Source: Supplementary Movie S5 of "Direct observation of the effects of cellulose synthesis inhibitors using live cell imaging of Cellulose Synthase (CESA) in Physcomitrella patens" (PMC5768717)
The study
The authors tag cellulose synthase proteins with a green fluorescent protein in the moss Physcomitrella patens and film them at the surface of protonemal (tip-growing filament) cells, with and without the cellulose synthesis inhibitors DCB and isoxaben.

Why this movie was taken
It is the representative isoxaben time-lapse for mEGFP-PpCESA5, with separate control (ethanol) and DCB movies for comparison. The cell is from a ppcesa5 knockout line expressing mEGFP-PpCESA5 from the maize Ubiquitin promoter. It was mounted on an agar pad with 40 µM isoxaben, and imaging began within 10 min. Single grey-scale panel: bright signal is mEGFP-PpCESA5, seen near the cell surface by variable angle epifluorescence microscopy. One frame every 2 s, 151 frames; the printed clock (min:s) runs from 00:00 to 05:00. The white scale bar is probably 5 µm, as in the matching figure; the movie legend does not state it.

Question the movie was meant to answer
How do mEGFP-PpCESA5 particles at the cell surface behave over time in the presence of isoxaben?

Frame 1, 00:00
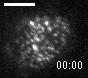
At the surface of this protonemal cell, cellulose synthases sit in the plasma membrane, where CESA subunits assemble into rosette complexes. Each complex draws UDP-glucose from the cytoplasm and extrudes glucan chains that become a wall microfibril. Because the fibril is anchored in the wall, continued polymerization is thought to push the complex along the membrane, so particle movement serves as a readout of synthesis. Golgi bodies and vesicles deliver new complexes, and endocytosis removes them.

Isoxaben tests this balance. In Arabidopsis it clears CESAs from the plasma membrane, whereas DCB tends to stall them there; whether moss responds the same way is the question here.

The drug was already present before filming, so this is an early treated state rather than an untreated baseline. mEGFP-PpCESA5 still populates the cell surface, with many small puncta crowded across the patch of cortex in focus, so isoxaben has not emptied the membrane by this point. A few larger, much brighter bodies are probably Golgi or vesicles just beneath the membrane, or several complexes too close to resolve. Some puncta look elongated, perhaps from neighbours merging or movement during exposure. A single frame cannot show whether the complexes are moving, and therefore whether they are synthesizing.

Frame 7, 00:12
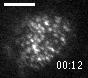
The membrane keeps its population of cellulose synthases over these 12 s, while the brightest bodies behave as a separate, more dynamic pool. One of them, at the edge of the patch, holds its place until 00:06 and is gone by 00:08, leaving dimmer puncta where it was. Loss within about 2 s is too abrupt for gradual bleaching of a fixed body. It was probably a Golgi body or vesicle dropping back out of the thin illuminated layer. Physcomitrella protonemata have no cytoplasmic streaming (PMC3476433), so local cytoskeletal transport or a small move in depth is likelier than being swept away; endocytic uptake or a small focus change there cannot be excluded. Two other bright bodies stay nearly in place, so the big bodies do not all leave together.

The small puncta flicker but show no clear net loss, so isoxaben is not visibly stripping the membrane on this timescale. Their lack of obvious travel does not show stalled synthesis: at the few hundred nanometres per minute typical of plant CESAs, a complex would advance only tens of nanometres here, below what this image resolves.

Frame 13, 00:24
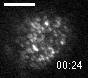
The cellulose synthase population is still holding at the membrane at 24 s, while a third large CESA-bearing body settles at the cortex. Across the patch, a faint streak gains a compact bright end by 00:14, which then stays bright at nearly the same site through 00:24, where it forms the tip of an arc. It is probably a vesicle or Golgi body coming to rest near the membrane, though clustering of complexes could look the same. The small mEGFP-PpCESA5 puncta keep changing in brightness from frame to frame, but no steady loss emerges beyond that flicker, so isoxaben has not produced visible clearance.

Two other large bodies remain in place throughout: a compact one, and a rod roughly 1 µm long if the bar is 5 µm, too large for a single rosette. They are probably Golgi bodies held at the cortex or tightly clustered complexes. In Arabidopsis, isoxaben also gathers CESAs into small compartments that can pause at cortical microtubules, but these bodies cannot be identified as such here.

At the patch margin, a punctum dims after 00:14, and a bright spot appears about half a micrometre away between 00:22 and 00:24. Such abrupt appearance suggests a vesicle or Golgi body entering the illuminated layer; insertion of new complexes is possible but unproven.

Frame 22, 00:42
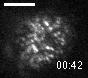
The cell is still exchanging its large CESA-bearing bodies near the membrane, while the population of small puncta shows no clear net loss, so isoxaben clearance remains undetected at 42 s. A faint punctum about 1.2 µm from the persistent compact body brightens abruptly by 00:26 and stays bright through 00:42. This lasting gain is probably a vesicle or Golgi body settling at the cortex, though local clustering of complexes could look the same.

Across the patch, the arc straightens into a rod-like body by 00:28. Its bright outer end fades between 00:34 and 00:36, and a bright body appears at its inner end between 00:40 and 00:42, a little over 1 µm from the earlier peak. If one body moved, it averaged nearly 0.2 µm/s, several times the 45 nm/s measured for Golgi stacks in moss protonemal tip cells (PMC3476433) and far above CESA motility. No intermediate position is seen in the gap, so two neighbouring sites brightening in turn fit better. The original rod stays put, suggesting it is tethered. None of this yet reports whether the small complexes are synthesizing.

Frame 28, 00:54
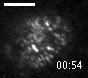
The large CESA-bearing bodies have mostly settled into a stationary phase. The body that brightened across the patch by 00:42 holds its place through 00:54, as a Golgi body caught at the cortex could do. The original rod also stays put, and from 00:50 it often shows two lobes, suggesting two adjacent bodies or clusters rather than one structure. The neighbour of the compact body also stays at its site; it drops in brightness between 00:48 and 00:50, partly recovers at 00:52 and dips again, within the range it has shown since arriving. It is therefore fluctuating rather than clearly losing cargo, perhaps by small moves in and out of the illuminated layer.

Small mEGFP-PpCESA5 puncta still occupy the membrane, though they look fainter and less distinct at 00:54. Their signal has varied from frame to frame, so this could be focus, bleaching or early loss of complexes, and it is not yet evidence of isoxaben clearance. Twelve seconds remains too short to judge their motility.

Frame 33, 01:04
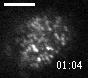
The cell is still exchanging individual CESA-bearing bodies while its membrane population holds. The compact body, fixed since the start, stays bright through 01:00, then falls to a faint trace by 01:02 and remains so at 01:04. Its neighbour persists, and a punctum nearly 2 µm from the original rod brightens by 01:02 and strengthens by 01:04. Opposite changes within seconds argue against bleaching or a uniform focus shift. Probably one vesicle or Golgi body released its cortical hold while another approached the membrane; endocytosis or local clustering could also contribute. Nothing visible links the two as one travelling body.

The original rod stays tethered, with more signal beside it from 01:00, perhaps other bodies gathering there.

Small puncta are distinct again across the patch, so the fainter look at 00:54 was not lasting loss of complexes. Clearance by isoxaben remains undetected, and whether these complexes are synthesizing is still unresolved.

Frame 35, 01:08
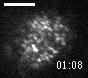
The CESA-bearing body held across the patch since 00:42 lets go after about 25 s at one site. It is compact with a short tail at 01:06. By 01:08 its bright core has faded, leaving a streak about 1.5 µm long that is brightest at the end toward the patch margin. If one body moved, its peak shifted over 1 µm in 2 s, far too fast for synthesis-driven CESA motility and roughly ten times the average Golgi speed in moss (45 nm/s, PMC3476433). The outer end is also the place that was bright until 00:34, so two neighbouring cortical sites taking turns in brightness is the simpler reading; small bodies entering and leaving each site, or cargo shifting along one elongated compartment, would both look like this.

The original rod remains tethered, so whatever disturbed this body did not move every large one. The punctum that strengthened about 2 µm from the rod at 01:04 also keeps its place, a little dimmer.

Across the patch, several puncta brighten by 01:08, which could reflect clustering, arriving vesicles or focus. Small mEGFP-PpCESA5 puncta still populate the membrane, with no isoxaben clearance visible.

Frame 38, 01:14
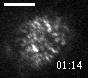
The cell is now holding some of its CESA-bearing material near the membrane as elongated arrays. The streak near the margin persists through 01:14 in nearly the same place, while its brightness shifts along its length and ends up concentrated toward the middle. Lasting 6 s, it is too stable to be blur from one passing vesicle, so a row of bodies or a stretched tubular compartment is more likely.

Across the patch, a chain about 1.5 µm long is present by 01:14. Its inner part is the neighbour of the former compact body, which has kept its site since 00:26; its outer part lights up at 01:14 where the compact body stood until 01:00. A vesicle or Golgi body probably revisited that cortical site, although a deeper body rising briefly back into the illuminated layer would look the same. The chain, the streak and the still-tethered rod slant roughly the same way, perhaps following cortical cytoskeleton, which is unlabelled here; directional blur may add to this.

Small mEGFP-PpCESA5 puncta flicker but remain, so membrane clearance by isoxaben is still not evident.

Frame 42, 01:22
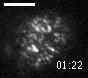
The cell is rearranging one CESA-bearing assembly near the membrane while others stay held. The chain across the patch is short-lived: its outer part is gone by 01:16, leaving the inner body, held at that site since 00:26, which is compact by 01:18 and stretched at 01:20. By 01:22 it is curved and faces a second, weaker curved body, together forming an open ring about 1 µm wide. In other plants, CESA-labelled Golgi bodies can look like rings because the label sits toward the cisternal rims, so this could be a Golgi body turning face-on. Two neighbouring bodies in a single frame would look the same.

The rod and the streak near the margin keep their places, the streak becoming a compact bright body on a site that was also bright between 00:14 and 00:34. A body beside the rod brightens at 01:16, then fluctuates without clearly joining it.

Small mEGFP-PpCESA5 puncta still flicker across the membrane without lasting loss, so isoxaben clearance remains undetected.

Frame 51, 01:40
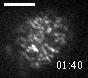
The cell loses the inner half of the ring-like assembly and keeps the outer half at the membrane. By 01:24 the inner curved body is gone and a compact spot stands about 1.2 µm away, deeper in the patch; that spot too is gone by 01:26. The outer body stays in place through 01:40, though dimmer after 01:28. The halves' separate fates make a face-on Golgi body unlikely; the ring was probably a long-held body with a brief neighbour. If the inner one became the spot, it moved about 0.6 µm/s, more than ten times the average Golgi speed in moss protonemata (45 nm/s, PMC3476433), so an unrelated small vesicle flashing into the illuminated layer fits better than a travelling Golgi body. Neither is a synthesizing complex.

The rod and streak remain held. A punctum near the streak's inner end brightens by 01:34 and lingers, more weakly, to 01:40.

Small mEGFP-PpCESA5 puncta still fill the patch, so 40 µM isoxaben has not visibly cleared the membrane after 100 s of filming. Whether those complexes are moving remains unresolved.

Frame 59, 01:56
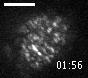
The original rod, tethered at the cortex since the start, now gains CESA-bearing material at one end. It holds its shape through 01:50, then narrows and gains a thin extension along its long axis by 01:52. By 01:56 a compact body sits at the end of that extension, barely separated from the rod. A separate body may have docked at the rod's tip, or a vesicle or tubule pulled away from it along a cytoskeletal track. If material did move out, it covered over half a micrometre within about 4 s, far too fast for synthesis-driven CESA motility.

On the rod's margin side, a curved bright body flashes up at 01:44 and has faded by 01:46; from 01:50 a weaker signal persists near that place, so a vesicle or Golgi body probably visited the cortex there before one began to settle.

Across the patch, the body left from the ring-like pair stays put, while a punctum brightens just over 1 µm away by 01:54 and remains. The streak near the margin dims and curves by 01:56.

Small mEGFP-PpCESA5 puncta persist amid flicker, so isoxaben clearance is still not evident.

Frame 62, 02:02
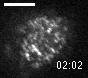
The rod's CESA-bearing material is now held at the cortex rather than travelling away. The compact body at its tip stays put through 02:02 while the gap fills in, leaving a lobed chain about 2 µm long. That weakens my idea of a vesicle pulling away along a track; a body docking beside the rod, or an elongated compartment with shifting cargo, fits better.

On the rod's other side, near the margin, a body brightens over these 6 s without moving, probably a Golgi body or vesicle settling closer to the membrane, though local clustering could look the same. Across the patch, the body left from the ring-like pair stays fixed, while its recently arrived neighbour loses its compact core between 02:00 and 02:02, so cortical holding is still individual.

Small mEGFP-PpCESA5 puncta persist just past two minutes of filming, with no visible isoxaben clearance. Some line up in slanting rows, perhaps along cortical cytoskeleton, but directional blur may contribute.

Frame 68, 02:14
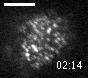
The rod has lost the CESA-bearing body at its tip: it is present at 02:02, gone at 02:04, and the remaining rod, about 1.3 µm long, holds its place to 02:14. My reading at 02:02 that this material was held at the cortex was therefore too strong; the contact lasted only about 10 s. The body probably detached and left the illuminated layer, though retraction into the rod is possible.

On the rod's margin side, two puncta brighten by 02:04 beside the body already settled there, and the group persists as a row about 2 µm long. Several Golgi bodies or vesicles may be held along one cortical track. Meanwhile, a short streak on the rod's other side dims by 02:06. Across the patch, the fixed body's neighbour regains a compact core by 02:06 and keeps it, so its earlier loss was not permanent departure, or another body took its site.

Small mEGFP-PpCESA5 puncta still populate the membrane, without visible isoxaben clearance.

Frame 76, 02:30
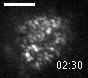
The cell loses two of its cortical arrangements at almost the same moment, while its firmly held CESA-bearing bodies stay. The margin row lasts to 02:20, but its two outer puncta dim by 02:22 and are faint or gone by 02:28, leaving the settled body bright. My suggestion that the row was held along one track therefore covers only a brief association. The rod keeps its place, as does the body left from the ring-like pair; that body's neighbour stretches at 02:20 and shows two peaks by 02:28. Deeper in the patch, a small CESA-bearing punctum appears by 02:26 and keeps its site, fluctuating, to 02:30.

Beside the fixed body, a small punctum disappears by 02:22, and a patch of membrane about 1 µm wide stays sparse through 02:30. The same patch was just as sparse for the first 100 s, at about 0.7 of the cell's average signal, and had only filled in partly around 01:50–02:20. It is therefore returning to its usual state, probably as passing CESA-bearing material leaves, not newly losing synthases. Elsewhere small mEGFP-PpCESA5 puncta remain, so this is not isoxaben clearance.

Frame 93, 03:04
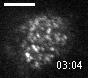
A CESA-bearing body arrives in the sparse patch of membrane beside the fixed body, so that patch is still open to delivery under isoxaben. The patch stays sparse to 02:42. By 02:44 a compact body sits in it, just over 1 µm from the fixed body, and it keeps its site to 03:02. By 03:04 its signal is broader and weaker, centred about 0.4 µm closer to the middle of the patch. An abrupt arrival followed by a pause of nearly 20 s suggests a vesicle or Golgi body tethered at the cortex; Arabidopsis vesicles also pause at the cortex before delivering CESAs. The spreading could be cargo delivery, but repositioning, neighbouring bodies or focus would look similar.

Deeper in the patch, the punctum that appeared at 02:26 brightens by 02:36, then fluctuates but keeps its site, so it too is held. The fixed body shows two lobes from 02:48, perhaps two adjacent bodies.

The rod and the bright margin body stay held. Small mEGFP-PpCESA5 puncta persist after three minutes. At typical plant CESA speeds, a complex would advance only 0.1–0.2 µm over these 34 s, so synthesis remains unresolved.

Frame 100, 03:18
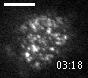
The CESA-bearing body that had spread beside the fixed body loses its bright signal by 03:06, but its patch of membrane does not return to being sparse. Weak puncta occupy it through 03:18, one brightening briefly at 03:14, and its overall signal stays near the cell's average, against about 0.7 of it during the first 100 s. A visiting vesicle or Golgi body that left synthases behind would give this, but so would unrelated puncta or out-of-focus signal shifting in, since no fusion is seen. Endocytosis or a local focus change could also explain the loss of the bright core.

Nearly 3 µm from the rod, the compact body at the former streak site briefly gains a tail about 1 µm long at 03:06. It is compact again by 03:08 with a faint separate streak nearby, and it then keeps its place. A tubule or vesicle may have left it, but a faint streak was already there at 03:04, so passing material fits too.

The rod, margin body and fixed body stay tethered. Small mEGFP-PpCESA5 puncta flicker elsewhere without net loss, so isoxaben clearance remains undetected.

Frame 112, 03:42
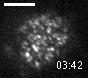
The cell's long-held CESA-bearing bodies keep their places while their neighbours turn over. The compact body nearly 3 µm from the rod stays fixed and gains a companion on its rod-facing side by 03:34, about 0.6 µm away, which remains through 03:42. That is probably a vesicle or Golgi body docking beside it, or part of the body spreading; local clustering of complexes would look similar.

An elongated body about 2.5 µm from the fixed body loses its bright core by 03:22, leaving only diffuse signal and weak puncta. It probably left the cortex, since bleaching alone should not be so abrupt or selective. The rod narrows and carries a faint extension at 03:34–03:38, but is compact again by 03:42, so no lasting export of material is seen.

Small mEGFP-PpCESA5 puncta still crowd the membrane. Some bright bodies look weaker, including the fixed one, perhaps from bleaching or focus, but isoxaben clearance is still not evident.

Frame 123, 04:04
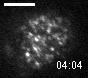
The cell reshuffles CESA-bearing bodies at the cortex while the long-held ones stay tethered. The companion I described as docked beside the compact body is present at 03:46 but gone by 03:50, while that body stays put, so their association was temporary.

Deeper in the patch, the body held since 02:26 keeps its site through 03:56, dips at 04:00 and recovers at 04:02. At 04:04 a brighter one lies about 0.6 µm closer to the rod, with weaker signal left at the old site. One Golgi body or vesicle may have shifted, but a newcomer would look the same, and a step of that size in 2 s is fast for a moss Golgi body. The rod stretches to nearly 2 µm at 04:00, then is shorter with a faint tail at its opposite end, suggesting transient contacts or cargo shifting along it rather than steady export.

Small mEGFP-PpCESA5 puncta persist. The membrane beside the compact body is sparse, but it was equally so from the start of filming, so this is a standing feature, perhaps an organelle or slight curvature keeping that zone dark, and not local loss under isoxaben.

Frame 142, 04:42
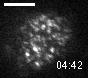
The cell is still passing individual CESA-bearing bodies through the cortex, so the delivery or recycling pool remains active nearly five minutes into filming. The body that appeared closer to the rod at 04:04 is already gone by 04:06, while the earlier site about 0.6 µm away is bright again. It stays bright to 04:16 and is weak from 04:20 onward, after nearly two minutes at that place. A brief hop and return, or two bodies alternating in the illuminated layer, would both fit.

The rod stays tethered, gains a parallel streak by 04:16 and looks broad at 04:24–04:30, then narrows, probably as neighbouring bodies associate transiently. About 1 µm from the fixed body, a bright spot flashes for one frame at 04:20 and again at 04:28, and a round body is there at 04:42. Repeated visits to one small area suggest a cortical docking site or an organelle hovering just beneath the illuminated layer, though chance arrivals cannot be excluded.

Small mEGFP-PpCESA5 puncta remain widespread. The zone beside the compact body is still sparse, as it has been throughout, and no general isoxaben clearance is visible.

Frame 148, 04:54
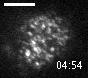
The cell brings a burst of CESA-bearing bodies to the cortex between the rod and the fixed body, so trafficking of the large pool has not slowed late in filming. One body appears abruptly by 04:44, about 1.7 µm from the rod and close to where another flashed at 04:04, and weakens by 04:46. By 04:48 two others have appeared, each roughly 0.8 µm from its site, and both remain to 04:54, the one farther from the rod weakening. A Golgi body or clustered vesicles may have divided or scattered, but independent arrivals fit equally well because no connecting movement is visible.

Another body brightens nearer the margin by 04:46 and stays. The long-held margin body enlarges from 04:46, and the rod gains a curved side lobe by 04:54, probably from neighbours docking, though local clustering could contribute. The round arrival from 04:42 persists, so it was held rather than just passing.

Small mEGFP-PpCESA5 puncta remain widespread. The zone beside the compact body stays sparse but no sparser than at the start, so isoxaben has not visibly cleared the membrane.

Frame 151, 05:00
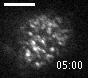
The cell ends the movie still moving CESA-bearing bodies at the cortex and still holding its membrane population. The rod's curved side lobe opens by 04:56, and a punctum stands about 1.5 µm from the rod's bright end. By 05:00 they form a slanting chain, as if bodies lined up along unlabelled cortical cytoskeleton, although neighbours brightening in turn would look similar. Across the patch the round body from 04:42 fades between 04:56 and 04:58 and stays weak, probably an organelle leaving the illuminated layer after about 15 s. The enlarged margin body and the compact body remain held.

Small mEGFP-PpCESA5 puncta are as numerous as at the start, so 40 µM isoxaben has not cleared them over five minutes; in Arabidopsis, an emptied membrane was reported after more than 20 min of imaging (PMC3557698), so later loss remains possible. The puncta that can be followed for a minute or more creep at a median of about 60–85 nm/min, in no sustained direction. Followed the same way, puncta in the study's ethanol control run at about 160–205 nm/min and those in DCB at about 25–30 nm/min, close to standstill. The complexes therefore probably stay in the membrane while synthesis slows, although this is one cell per treatment and crowding can add apparent motion.

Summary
In protonemal cells, cellulose synthase complexes in the plasma membrane are thought to move as their growing glucan chains push them, while trafficking delivers and removes them. Here, small mEGFP-PpCESA5 puncta occupy the cell surface from 00:00 to 05:00, already under isoxaben. They flicker, but about as many are detected in the last minute as in the first. Overall brightness says little, because it stays flat here and in the companion movies, probably through rescaling of the display.

A second pool of larger, brighter bodies, probably Golgi bodies, vesicles or clustered complexes, turns over one by one. Some vanish within about 2 s (00:06–00:08, 01:00–01:02). Others arrive abruptly (02:42–02:44), including several between the rod and the fixed body at 04:44–04:48. One rod-shaped assembly keeps its site throughout, gaining and losing neighbours (01:52–02:04, 04:54–05:00). The fixed body holds its place from 00:26, and a body near the margin from about 02:02. Bright signal also switches between neighbouring sites (00:34–01:08, 04:02–04:06). One sparse zone fills after 02:44; another, beside the compact body, is sparse from start to end. So the cell retains its surface synthases and still rearranges CESA-bearing material near the membrane.

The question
Largely answered for this cell. In isoxaben, mEGFP-PpCESA5 particles persist at the cell surface but move little. Small puncta remain widespread at 00:00, 01:04, 01:56, 03:18 and 05:00, so there is no rapid clearance; in Arabidopsis, an emptied membrane was reported after more than 20 min of imaging (PMC3557698), so slower loss is not excluded. Puncta followed for at least a minute have a median speed of about 60–85 nm/min. The same tracking gives about 160–205 nm/min in the ethanol control, where particles run steadily in both directions, and 25–30 nm/min in DCB, where they are almost frozen. Isoxaben therefore slows particle movement two- to threefold here, and the remaining motion lacks a sustained direction. Crowding and flicker probably add to that remainder, so true movement could be lower. One cell per treatment cannot give the spread between cells, and slowed movement is an indirect sign of slowed synthesis.

Bright bodies appear and disappear over seconds (01:00–01:04, 04:42–04:54), probably through organelle traffic. Similar abrupt events occur in the control and DCB movies, so this turnover is not specific to isoxaben.

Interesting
First, the rod stays within about 0.2 µm of one site for five minutes while nearby bodies come and go. Golgi stacks in moss protonemal tip cells travel on average 8 nm/s net (PMC3476433), about 2.5 µm in that time, so a freely moving Golgi body is unlikely; a tethered one or a lasting cluster of complexes would fit. Long-held bright bodies also appear in the untreated control. Confidence is high for persistence, low for identity. Co-imaging Golgi, endosome and microtubule markers would distinguish these, and depolymerizing actin or microtubules would test tethering.

Second, bodies repeatedly return to the same small sites (00:14–00:34 and again from 01:08; 04:04 and 04:44; 04:20, 04:28 and 04:42) and sometimes form slanting rows (02:04–02:20, 05:00). Cortical docking sites along shared cytoskeleton could explain both. Confidence is low, since chance neighbours, directional blur or small changes of depth could contribute. Labelled actin and microtubules, compared with randomized particle positions, would test this.

Third, abrupt arrivals of bright bodies are about three times as frequent per area as the control cell's average, but some patches of that control cell are as busy. Isoxaben might redirect CESAs into compartments, as in Arabidopsis; position along the filament could equally explain it. Confidence is low. Many cells per treatment, filmed at matched positions for longer and after drug washout, would test it.

